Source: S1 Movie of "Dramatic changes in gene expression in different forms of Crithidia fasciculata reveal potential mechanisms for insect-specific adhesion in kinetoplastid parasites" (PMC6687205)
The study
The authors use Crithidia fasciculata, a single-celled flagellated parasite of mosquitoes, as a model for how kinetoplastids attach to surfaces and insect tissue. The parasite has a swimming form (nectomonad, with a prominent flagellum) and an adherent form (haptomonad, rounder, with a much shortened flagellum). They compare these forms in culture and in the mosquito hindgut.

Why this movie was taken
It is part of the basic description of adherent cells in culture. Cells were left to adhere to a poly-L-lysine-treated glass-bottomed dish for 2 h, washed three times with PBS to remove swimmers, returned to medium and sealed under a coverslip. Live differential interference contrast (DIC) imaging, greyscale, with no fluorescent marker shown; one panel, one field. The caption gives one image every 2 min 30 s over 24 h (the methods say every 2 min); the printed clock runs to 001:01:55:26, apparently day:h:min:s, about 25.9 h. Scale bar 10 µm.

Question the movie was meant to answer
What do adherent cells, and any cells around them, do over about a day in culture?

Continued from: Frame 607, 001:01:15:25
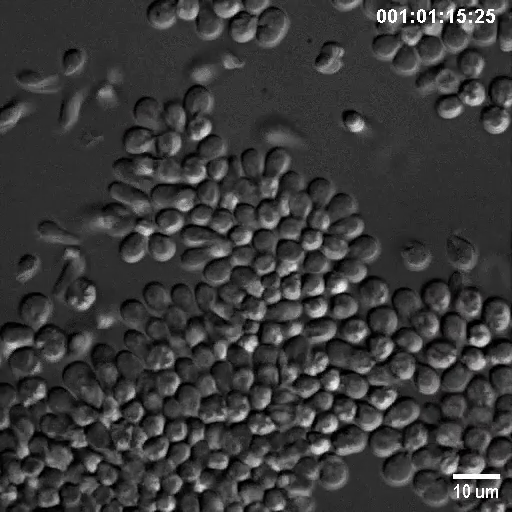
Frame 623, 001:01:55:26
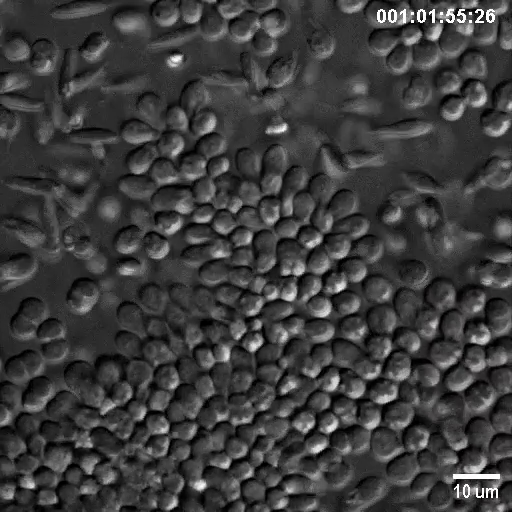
The left group's haptomonads are finally dividing, again with mixed outcomes. One of the four is two cells by 01:30, another is two-lobed by 01:45, and the detached-looking one is clefted at 01:55. The fourth lengthens, looks two-lobed at 01:30, then appears as a single narrow body and is gone by 01:45, probably having left, perhaps as two daughters. The next clefted cells below belong to the adjoining sheet. This round comes about 4.5 h after the last, so the cycle has lengthened modestly, perhaps through nutrient or oxygen depletion in the sealed dish.

The upper lobe's left rim has also lost cells. Two slender bodies lie side by side there at 01:20; the lower one moves at its outer end, with its inner end seemingly still held, at 01:30–01:35, and has gone by 01:45. The other and its rounded neighbours stay. This looks like a cell swimming itself free after division.

Free, mostly slender nectomonad-like cells at least double within 30 min, mainly from 01:30. Local rim losses and a 3–4 h cycle cannot explain that, so most probably swam in from elsewhere, where they may have been released or divided freely. Over the day, attached cells have thus built a dense sheet by dividing in place, while some daughters, often as sister pairs, left it amid a fluctuating swimming population.

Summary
*Crithidia fasciculata* haptomonads grow on the glass by dividing in place. They begin as scattered round cells. The two central lone cells become pairs by about 1 h, foursomes by 4:50, about eight cells each by 8:10–8:30 and about fifteen or sixteen by 12:45. Four rounds begin within about 11 h, so a cycle averages about 3.6 h (range 3–4 h). Sisters at first divide nearly together, then drift apart. The two colonies form one sheet by 15:55 and meet the right-hand colony by about 22:30. Late cycles are only slightly longer, about 3.5–4.5 h.

Adhesion is not permanent. In the left colony both daughters of one cell leave by 9:35, all the small newborns leave by 13:40, and two whole sister pairs leave between 22:10 and 22:15. Rim cells of the sheet also leave, mostly 10 min to an hour after division, often lengthening or moving first. Elongated cells, some dividing, pass throughout and become abundant at the end. In other work, a shortened flagellum with an attachment plaque at its tip holds the cell (PMC11520290); it is not resolved here.

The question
Over about a day, adherent cells mostly stay, divide repeatedly and keep enough daughters attached to build dense colonies. Comparing 00:00:00, 14:40:14 and 22:05:22 shows this clearly. Surrounding cells swim past, and some divide off the glass, as one does beside the left trio by 01:15. A projecting flagellum is visible on one nectomonad at 19:25:19, and slender swimmers crowd the last frame.

The movie therefore answers the growth question clearly and the origin of swimmers partly. Attached cells are seen to lengthen or beat at their places and then vanish (18:55–19:05, 22:20–22:35), but none is followed after leaving. Swimmers left after washing, arrivals from elsewhere and free division also contribute or remain possible. Poly-L-lysine means that staying put does not prove flagellar attachment.

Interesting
1. Sisters usually share a fate. At 22:15 two complete pairs left and two stayed; pairs also left by 9:35, 15:25 and 19:05. Other work describes rosette cells making either two attached or two swimming daughters (PMC11520290), so the choice may be made before cytokinesis. Moderately sure of the pattern, with at least one likely exception at 18:25; its mechanism is a guess. Test by following pairs with a flagellar and an attachment-plaque marker, on uncoated glass too.

2. A lone round cell appeared by 05:25 and made four attached cells by 11:55, but its line was gone by 15:15, while large colonies persisted. Neighbours may stabilise adhesion, or this line may have switched to making swimmers. Low confidence, from one lineage and with large colonies also losing cells. Test by measuring detachment against colony size under controlled flow.

3. Free cells at least doubled in the last 30 min, after a briefer burst around 00:35–00:50, too fast for local division or the few visible rim losses. A shared cue, such as nutrient or oxygen depletion, might trigger release or gathering elsewhere. Confident in the rise, not its cause. Test with wide-field tracking, differently labelled starting populations, and medium or oxygen renewal.

